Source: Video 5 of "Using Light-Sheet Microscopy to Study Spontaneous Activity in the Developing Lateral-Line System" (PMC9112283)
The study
The authors use light-sheet microscopy and genetically encoded calcium sensors in living zebrafish larvae to study calcium signals in the developing lateral line, in sensory hair cells and the cells that surround or contact them, without applied stimuli.

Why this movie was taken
To record two cell types in the same organ together. It shows one whole neuromast of a double-transgenic larva at day 3, pinned and paralysed with α-bungarotoxin. Magenta is the red calcium sensor RGECO1 in the cytosol of hair cells (myo6b:RGECO); green is GCaMP6s in the cytosol of cholinergic efferent terminals (chat:Gal4; UAS:GCaMP6s), which contact hair cells. Both sensors brighten when calcium rises. Single panel, maximum projection of volumes from one arm of a diSPIM, green and red volumes taken in quick succession, one pair every 5 s. The printed clock runs from 0 to 945 s (legend: 900 s); playback 150× real time. Scale bar 5 µm.

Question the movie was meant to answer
Does calcium change over time in the hair cells or the efferent terminals without a stimulus, and how, if at all, do the signals in the two relate?

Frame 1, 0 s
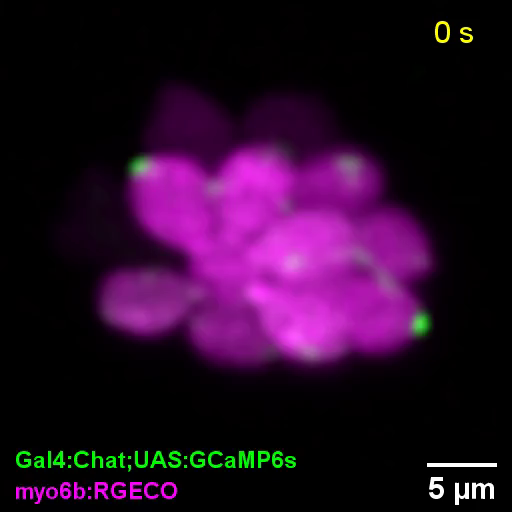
A neuromast is a small sense organ in which hair cells turn water motion into neurotransmitter release. Deflecting the hair bundle opens mechanotransduction channels, the cell depolarises, and CaV1.3 channels let calcium in at the basal ribbon synapses onto afferent neurons. Cholinergic efferents from the hindbrain also synapse on the hair-cell base. In other work they fire with swimming commands [PMC6947483], and their acetylcholine opens α9-containing receptors, whose calcium influx activates SK channels and inhibits the cell; α-bungarotoxin, used here for paralysis, blocks this effect [PMC8545859]. Efferents can therefore still fire under central drive, but their usual effect on hair cells is probably weakened.

With no stimulus applied, the recording asks whether either partner's calcium fluctuates and whether the two are linked.

At the start, about ten hair cells form a rosette with clearly different RGECO levels, and a few at the edge are very dim. Those may be younger cells with little sensor, or cells with low calcium; one frame cannot separate expression from calcium. GCaMP6s marks two bright spots at the outer edges of hair cells, probably boutons, plus faint patches and a thin process running between cells. The rest of the arbor is dim. That could be a resting efferent or one caught in weak activity, and one frame cannot tell; nor can the projection prove which cells it contacts.

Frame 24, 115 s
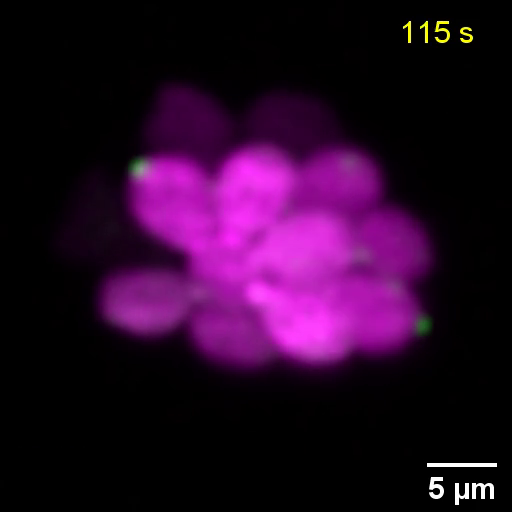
The efferent fires in brief episodes that involve the whole arbor. GCaMP6s is partly raised at 0 s, low at 5 s, then rises in nearly all boutons together at 10, 40, 85 and 95 s, most strongly at 95 s, when a dozen or more spots light up around and between hair cells. Each time it is back near baseline 5 s later. Such synchrony fits action potentials invading every branch of one axon, or a shared hindbrain command reaching several axons, with calcium entering each bouton through voltage-gated channels. Paralysis blocks muscle, not central motor drive, so these may be fictive swim bouts; in other larvae, efferent boutons light up together with each fictive bout [PMC6947483]. No motor recording confirms it here. The larger rise at 95 s probably reflects a longer or denser spike burst.

Hair cells show no matching rosette-wide change but have slower calcium changes of their own. RGECO in the central cell climbs by about 15% between 5 and 25 s, mostly after the 10 s burst, and falls back by 40 s. The lower oval cell brightens around 60 s with the efferent quiet, and the upper central cell rises by about 10% over the whole interval. With α9 receptors probably blocked, missing coupling here would not exclude it normally.

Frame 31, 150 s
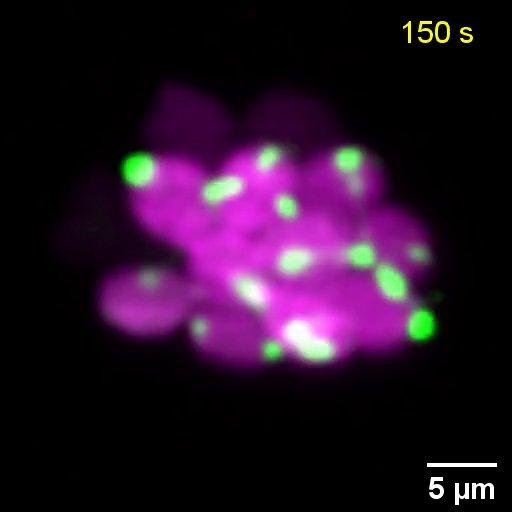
The efferent fires twice in quick succession: a weak episode at 130 s, back near baseline by 135 s, then a strong one that begins by 145 s and is still growing at 150 s. Bouton calcium therefore clears within about 5 s, and the continued climb suggests sustained or repeated spiking that adds calcium faster than the boutons can remove it. The two outer boutons stand out in both events, while fainter ones emerge mainly in the large one. This is probably graded calcium entry across a shared arbor, with weak boutons crossing the detection limit, rather than recruitment of new axons. Thin GCaMP6s-filled processes now link several boutons, which supports varicosities strung along a common branch.

Hair cells still show no rosette-wide RGECO response. The upper central cell, brighter at 115 s, dims by about 5% between 125 and 135 s, around the weak burst, then changes little through the much stronger one. The decline therefore follows neither burst strength nor the main event, and may simply be the cell's own drift. The pale patches over hair cells are overlapping boutons in projection, not evidence of hair-cell calcium entry.

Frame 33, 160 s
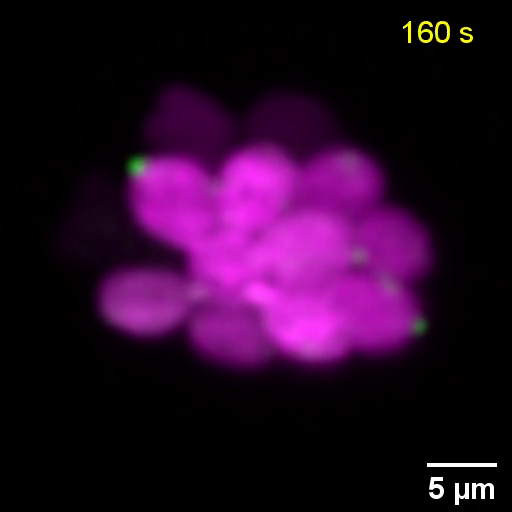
The efferent burst stops abruptly. GCaMP6s is strong in every bouton at 150 s and close to baseline across the arbor by 155 s, with only slight further dimming by 160 s. Spiking therefore probably ended soon after 150 s, and pumps, exchangers and mitochondria cleared the calcium. Five seconds is an upper limit on this clearance, set by the sampling interval and GCaMP6s's own slow decay. The shared collapse again suits a common spike train ending. The upper-left outer bouton keeps the most signal, but it is also among the brightest at rest, so this need not mean slower clearance.

Most hair cells hold steady, without a rosette-wide rebound. The upper central cell becomes about 3% brighter in RGECO by 155 s and stays so at 160 s. Release from efferent inhibition could do this, but the step is no larger than this cell's ordinary fluctuation, and with α9 receptors probably blocked, its own calcium entry is at least as likely.

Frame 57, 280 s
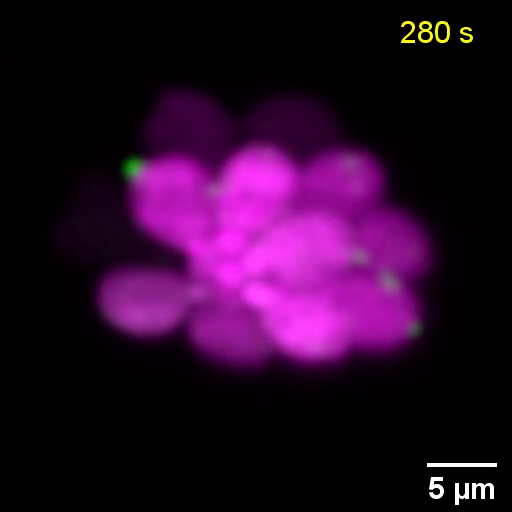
The efferent keeps firing in short bursts rather than resting. GCaMP6s fills the whole arbor at 185, 195 and 205 s, a cluster with gaps of about 10 s, then again at 245 and 270 s, and is down by the next sample each time. Only the stretches up to 180 s and from 210 to 240 s are quiet. The same boutons take part every time, with the faint ones clearest in the strong burst at 205 s. Episodic motor drive from the hindbrain would produce such irregular clusters. Between bursts, the outer bouton beside the upper-left hair cell keeps a steady GCaMP6s signal, probably from higher resting calcium or more sensor.

The hair cells do not dip with the cluster: the upper central cell stays within a few percent through all three bursts. At 245 s every hair cell, including the very dim edge ones, brightens by about 10% for one sample and then returns. Such a uniform step is more likely a change in red excitation or collection than calcium entry in all cells at once. RGECO where the narrow apical ends converge creeps up between about 175 and 220 s, across bursts and pauses alike. At 280 s it rises modestly in the central and upper central cells, one sample after a burst was last fading. Their own calcium entry could do this.

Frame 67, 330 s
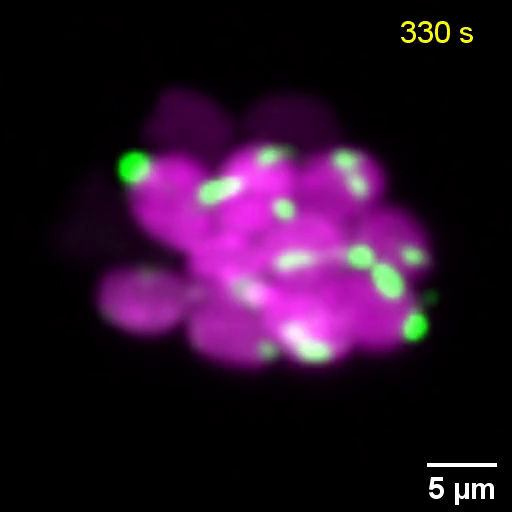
The efferent leaves a quiet period with a spell of strong firing that is broken in the middle. Its boutons remain at rest through 305 s, light up across the arbor by 310 s, grow to 320 s, return to baseline at 325 s and are fully bright again at 330 s. Holding calcium up for at least 10 s probably requires continued or repeated spiking; the gap shows that the drive then stopped and restarted. The elongated central bouton keeps brightening to 320 s, as does the process joining it to the right-hand pair, while the strongest boutons change less, perhaps because their sensor or the display is near saturation.

The hair cells follow their own courses. RGECO in the upper central cell rises by about 6% at 285 s with the efferent silent, then drifts down, mostly before the burst begins at 310 s, so efferent firing cannot have started that decline. The upper-right cell instead gains about 15% from 310 to 330 s, while the efferent is firing, and the lower oval cell also rises. That is opposite to what inhibition predicts and probably reflects spontaneous calcium entry in each cell. No clear boutons appear at the very dim edge cells, which may be young and not yet contacted.

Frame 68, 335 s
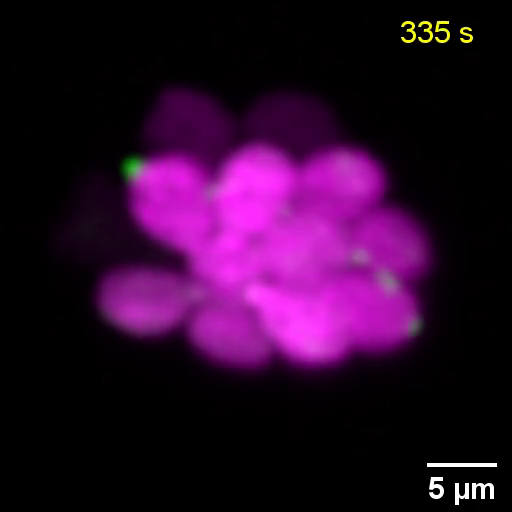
The second efferent burst ends between 330 and 335 s. GCaMP6s falls in every bouton, leaving the upper-left outer bouton clearest and faint traces in the right-hand pair and right outer bouton. Since the arbor was also at rest at 325 s, this burst lasted less than 10 s. Another arbor-wide collapse within one sampling interval supports a shared spike train stopping, with rapid calcium clearance.

As the efferent falls silent, RGECO is brighter in almost every hair cell. The upper central, upper-left, lower-right and upper-right cells gain roughly 7-11%, but the very dim edge cells, where no boutons were seen, gain a similar proportion, and only the central cell does not. A shared step of this kind looks more like a change in red excitation or collection than release of selected cells from efferent inhibition. The upper-right cell's rise began about 20 s earlier, during the firing, so for that cell at least part of the gain is probably its own calcium entry through CaV1.3 or partly open mechanotransduction channels. This transition therefore adds little evidence for coupling.

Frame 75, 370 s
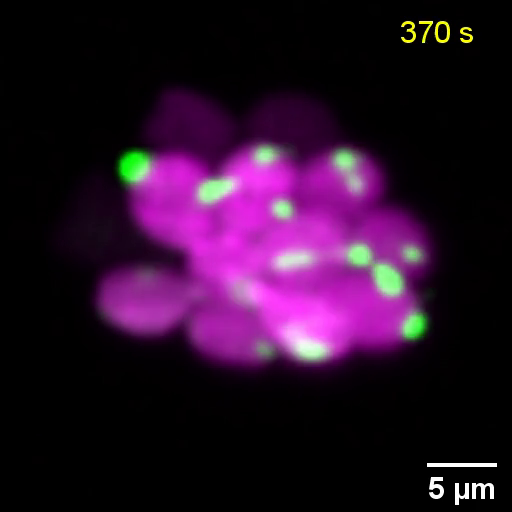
The efferent goes from rest to a strong, arbor-wide discharge within one sampling interval. Its boutons stay near baseline from 335 to 365 s, then all light up by 370 s, including faint ones over the left and lower oval hair cells. With no visible build-up, this fits a dense spike train arriving suddenly from the hindbrain and opening the boutons' voltage-gated calcium channels together.

During the silence the hair cells change calcium one by one and in opposite directions. The upper central cell loses about 10% of its RGECO signal between 340 and 365 s, and the upper-right cell falls back from its high level to near its earlier one by 360 s. The lower oval cell instead peaks at 350 s and then declines, while the lower-right cell climbs to 365 s. Efferent rest therefore does not hold hair-cell calcium high, and these courses probably reflect each cell's own calcium entry and clearance. When the burst arrives at 370 s, the upper central cell does not dim but is very slightly brighter, the central cell barely changes, and the dim edge cells hold steady. This onset gives no support to efferent inhibition of these cells.

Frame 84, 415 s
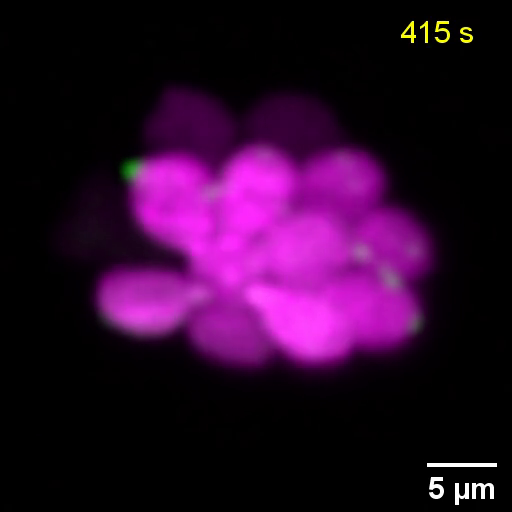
The efferent fires two separate bursts and then falls silent. GCaMP6s, high at 370 s, is near baseline in every bouton by 375 s, rises across the whole arbor at 385 s, and is back at rest by 390 s. The same boutons light up each time, so the hindbrain drive probably arrives as brief packets sent down the same axon or axons.

The upper central hair cell does not follow these bursts: its RGECO stays level from 375 to 390 s. The central cell gains a few percent across the 385 s burst instead of dipping. Efferent inhibition of these cells is therefore not visible here, as might be expected if α-bungarotoxin blocks their α9 receptors.

During the later silence the left oval cell begins a clear calcium rise, steadily brightening by about 10% between 395 and 410 s and more by 415 s, and the upper-left cell rises too. This starts while the efferent rests, so these cells probably have their own spontaneous calcium entry. At 415 s itself most cells, including the dim edge ones, are brighter, so part of that last step is probably a shared imaging change; only the left oval and upper-left cells clearly exceed it.

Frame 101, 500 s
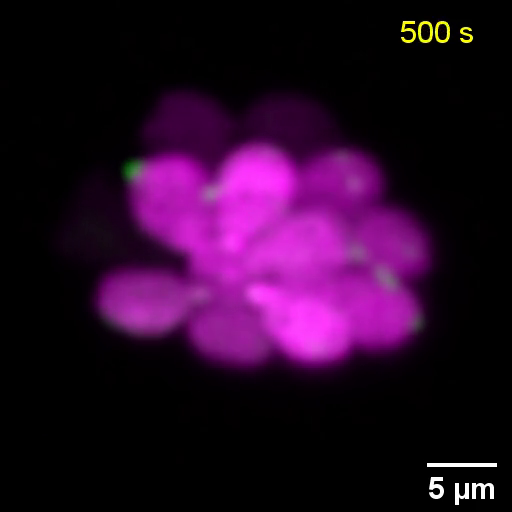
The efferent fires three arbor-wide bursts, at 420, 435 and 445 s, each separated by quiet samples, and then rests from 450 to 500 s. The same boutons take part as before. The 435 s burst is the strongest and the 445 s one clearly weaker, which fits brief packets of central drive of varying spike number.

The left oval hair cell reaches the peak of a long calcium rise during this cluster. Its RGECO, already climbing at 415 s, wavers and then tops out at 445-450 s, about 35% above its level at 395 s, before declining steadily to near its starting level by 500 s. It gains calcium while the efferent fires and loses it while the efferent rests, the opposite of simple efferent inhibition. Because the rise began before the cluster, efferent excitation need not explain it either. A spontaneous episode of calcium entry, through CaV1.3 or partly open mechanotransduction channels, is the likeliest source.

The upper-left cell stays raised through the bursts and falls from about 460 s, as does RGECO where the apical ends converge. The upper central cell only fluctuates, briefly brighter at 480 s. Neighbours thus set their calcium independently, and none shows a dip locked to the three bursts.

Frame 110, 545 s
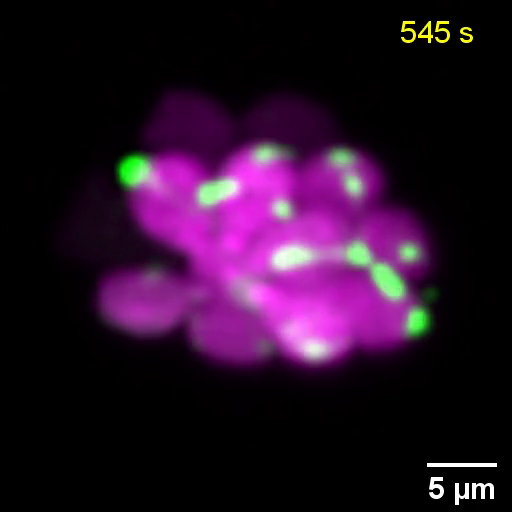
The efferent ends its rest with two separate bursts. GCaMP6s stays near baseline through 525 s, fills the arbor at 530 s, is mostly back at rest by 535 s and returns more strongly at 545 s. The same boutons take part both times, but the second burst also brings out a faint bouton over the left oval cell and strengthens the ones on the bright lower cell. More spikes per burst, and so more calcium entry per bouton, would explain this without recruiting another axon.

RGECO in the upper central hair cell is steady through the 530 s burst, falls by about 3% at 540 s with the efferent silent, and by about as much again at 545 s as the stronger burst arrives. The central, lower-right and bright lower cells also fall by about 4% between 540 and 545 s, while the upper-right and dim edge cells barely change. Efferent inhibition through α9 receptors that escaped the toxin could contribute to the second step. However, the upper central cell's decline had already begun, steps of this size occur without bursts, and the 530 s burst had no such effect, so the coupling remains unproven.

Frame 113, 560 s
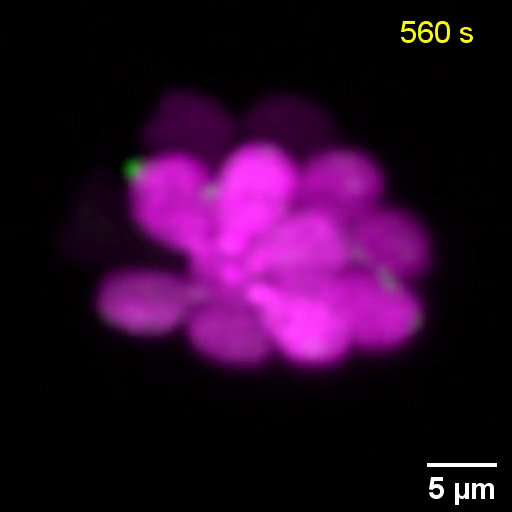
The efferent's second burst winds down and stops. GCaMP6s is still high across the arbor at 550 s but fading unevenly: the inner bouton over the upper-right cell is nearly gone and the central elongated one has shrunk, while the outer boutons hold. Spiking was therefore probably slackening, with boutons differing in calcium load or clearance, before the arbor-wide collapse by 555 s.

The hair cells change little as the efferent falls silent: at 555 s the upper central and central cells are within about 1% of their level in the burst, and only the lower oval cell rises clearly. By 560 s the upper central cell has gained about 7% and the lower-right about 5%. The dim edge cells also brighten by a few percent, so part of this step is probably shared imaging change, with a real excess in the upper central cell. Release from residual α9-mediated inhibition is possible, but in toxin-free larvae hair-cell glutamate release recovers substantially within about 100 ms of a motor burst ending [PMC6947483]. A rise only in the second sample after the collapse therefore fits spontaneous calcium entry at least as well.

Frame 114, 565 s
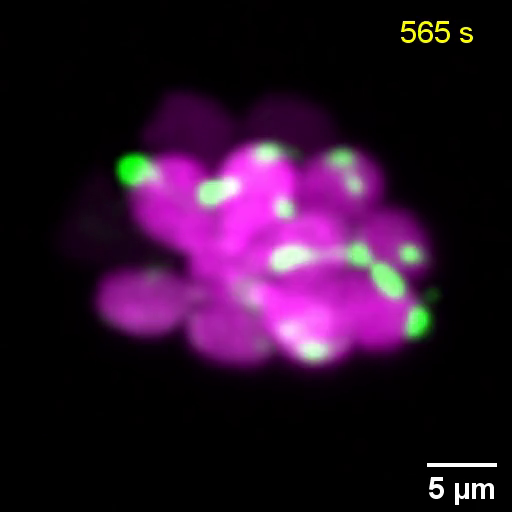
The efferent fires again after about 10 s of rest, its third burst since 530 s, so the hindbrain drive is now arriving as a cluster with gaps of roughly 10 s. GCaMP6s, low in all but the upper-left outer bouton at 560 s, fills the arbor by 565 s, including the bouton on the right-hand cell and faint ones on the left and lower oval cells. The thin process again joins the central bouton to the right-hand pair, as expected if action potentials load varicosities along one branch.

The hair cells gain rather than lose calcium signal as this strong burst arrives. RGECO rises by about 3% in the upper central cell and by about 4-6% in the central, lower-right, bright lower and both oval cells, including parts of the cells away from any bouton. The very dim edge cells do not rise. Efferent inhibition predicts the opposite, so it is not visible at this onset. Calcium entering through residual α9 receptors could in principle raise RGECO, but other strong bursts brought no such gain, so coincident spontaneous entry or a brief imaging change is as likely.

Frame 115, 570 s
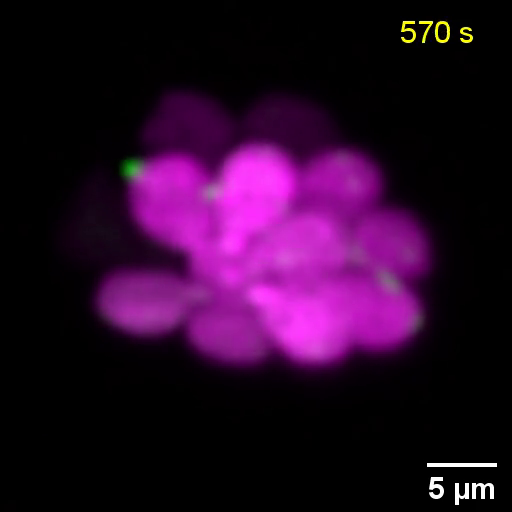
The efferent's third burst of this cluster is already over. GCaMP6s falls across the whole arbor between 565 and 570 s, so this burst lasted less than 10 s, from silence at 560 s to silence again. The hindbrain drive probably stopped on every branch at once, and the boutons cleared their calcium quickly. Only the upper-left outer bouton stays clear, with traces between the upper-left and upper central cells and along the right-hand chain. The right outer bouton is now almost undetectable although it was bright in the burst, so bouton brightness during firing does not simply predict resting signal.

RGECO falls in most hair cells as the efferent goes quiet. The central cell loses about 9% and the lower-right, bright lower and both oval cells about 6-8%, undoing the rise seen in the burst, while the upper central cell loses only about 2% and the dim edge cells hold steady. Release from inhibition would instead raise calcium, so this transition argues against it. The upper central cell stays high across both burst and silence, suggesting a calcium rise of its own.

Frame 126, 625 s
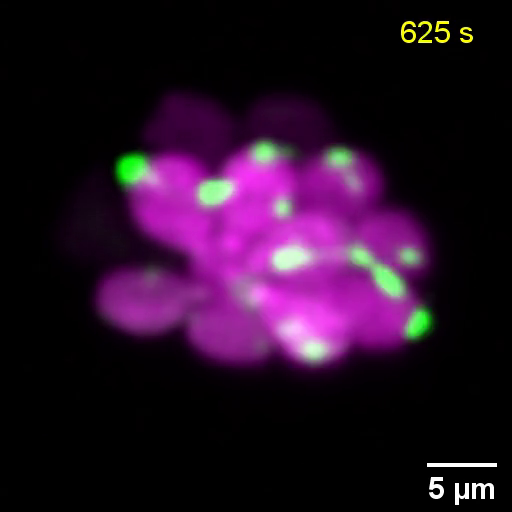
The efferent fires three more bursts with irregular pauses. GCaMP6s fills the arbor at 575 s, is low from 580 to 600 s, rises at 605 s and more strongly at 610 s, rests at 615 and 620 s, and returns strongest at 625 s. The 605 s stage already engages the outer and right-hand boutons; the later samples intensify these and reveal boutons over the lower bright and left oval cells. This again suggests graded spiking in a shared arbor.

The upper central hair cell loses about 15% of its RGECO signal between 570 and 600 s. The fall is clear at the 575 s burst but continues through more than 20 s of efferent silence, so ongoing inhibition cannot account for most of it. Falling spontaneous calcium entry probably does. It then stays low and level through the bursts at 605-610 and 625 s. At 585 s every cell, including the dim edge ones, is about 10% brighter for one sample only, which is probably an imaging change rather than calcium. At 625 s the lower-right cell is about 4% dimmer than at 615-620 s, but steps of this size also occur without bursts.

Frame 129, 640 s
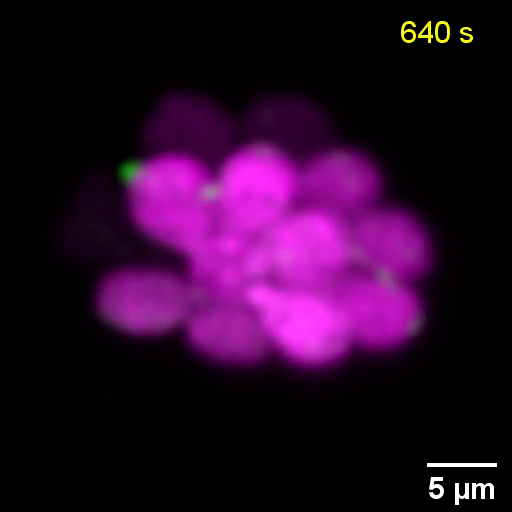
The efferent falls silent and stays at rest. GCaMP6s collapses in every bouton between 625 and 630 s, leaving the upper-left outer bouton and faint traces along the right-hand chain, so the hindbrain drive probably stopped on all branches together.

The hair cells do not respond as the burst ends: RGECO in the upper central, central, lower-right and bright lower cells is nearly level from 625 to 635 s. At 640 s it then rises abruptly in most bright cells at once, by about 10% in the central, lower-right and both oval cells and by 6-9% in the upper central, upper-left, right-hand and bright lower cells. The upper-right cell and the dim edge cells change least. The rise comes with GCaMP6s already flat, so overlap with bright boutons cannot explain it. Its delay of 10-15 s makes release from efferent inhibition unlikely, because inhibition in toxin-free larvae reverses within a fraction of a second [PMC6947483]. A nearly simultaneous step across neighbours could be shared calcium entry, for instance from a small movement of their bundles, or a brief imaging change; one sample cannot separate them.

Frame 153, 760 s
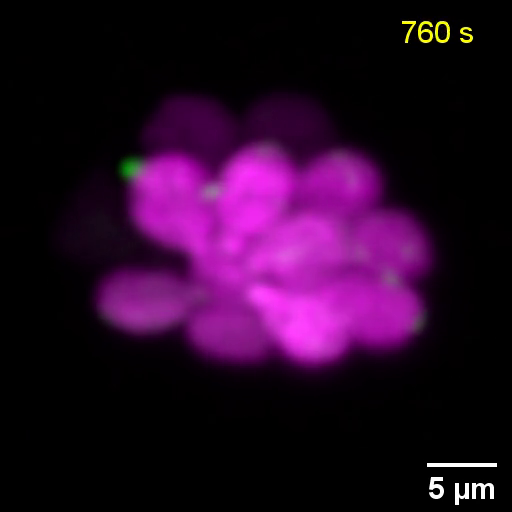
The efferent rests for two full minutes while the hair cells change calcium individually. No burst appears at any 5 s sample from 640 to 760 s, the longest silence so far. Only the resting boutons remain visible, chiefly the upper-left outer one, with faint spots beside the upper central cell and on the right-hand chain that vary without an arbor-wide rise. This fits episodic hindbrain drive with long pauses.

The step seen in most cells at 640 s is gone by 645 s, so it was not a lasting rise. RGECO in the central hair cell then drifts a few percent lower, to a minimum around 670 s, and partly recovers. The upper-right cell instead gains about 10% between 645 and 700 s and holds most of it. The upper central cell fluctuates around a steady level. At 680 s most cells, and the convergence of their apical ends, brighten together for one sample, as at 640 s; shared bundle movement or an imaging change could do this.

With no efferent firing at all, single cells still rise, fall and fluctuate by several percent from one sample to the next. Their calcium is therefore set largely by intrinsic entry, and this scatter is the size that any efferent effect would have to exceed.

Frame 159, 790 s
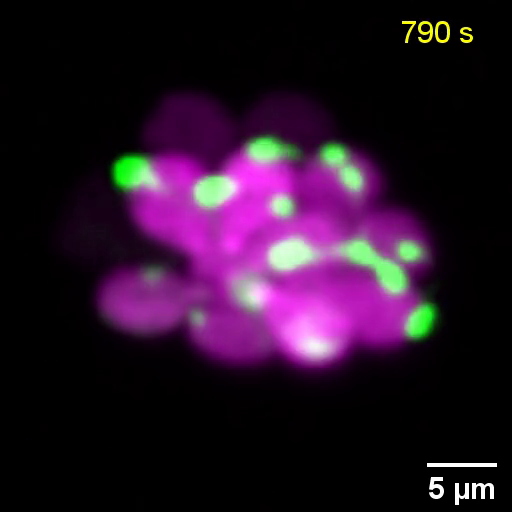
The efferent ends its long rest with two separate bursts. GCaMP6s fills the whole arbor at 765 s, is back at baseline by 770 s, stays there through 785 s, and returns more strongly at 790 s. The first burst therefore lasted less than 10 s. The same boutons take part both times, but the second, the strongest so far, also enlarges the faint ones on the left and lower oval cells, as expected if a denser spike train brings more calcium into each bouton of a shared arbor.

The hair cells scarcely respond. RGECO in the upper central cell is unchanged by the 765 s burst and about 2% lower at 790 s, less than its ordinary change from sample to sample during the preceding silence. The upper-left, convergence, dim edge and left oval signals also stay within that scatter. The lower-right cell gains a few percent around 765-775 s and loses them by 790 s, with no consistent relation to the two bursts. If even such strong release leaves hair-cell calcium nearly unchanged, the α9 receptors are probably well blocked, or these cells carry too little calcium entry at rest for inhibition to show.

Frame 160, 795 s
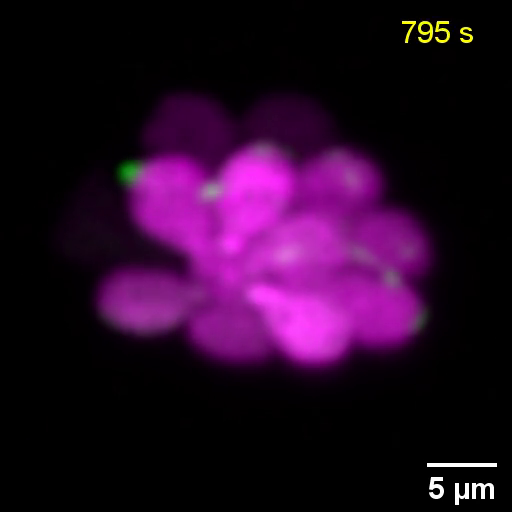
The efferent stops firing on every branch at once. GCaMP6s falls from strong to near baseline in all boutons, leaving the upper-left outer one and weak traces beside the upper central cell and along the right-hand chain. Since the arbor was also quiet at 785 s, this burst lasted less than 10 s. The pale patches on the bright lower cell vanish with it, so they were overlapping boutons.

The hair cells show no clear response to this sudden silence. RGECO in the upper central cell is about 1-2% higher, within its usual fluctuation, the upper-right, left oval and dim edge cells hold steady, and the upper-left, lower-right and bright lower cells are about 2% lower. Release from efferent inhibition should raise calcium in the affected cells, and after so strong a burst the effect ought to be at its largest. Its absence fits effective block of α9 receptors by the toxin, although an effect over within 5 s, or too small for RGECO, would be missed.

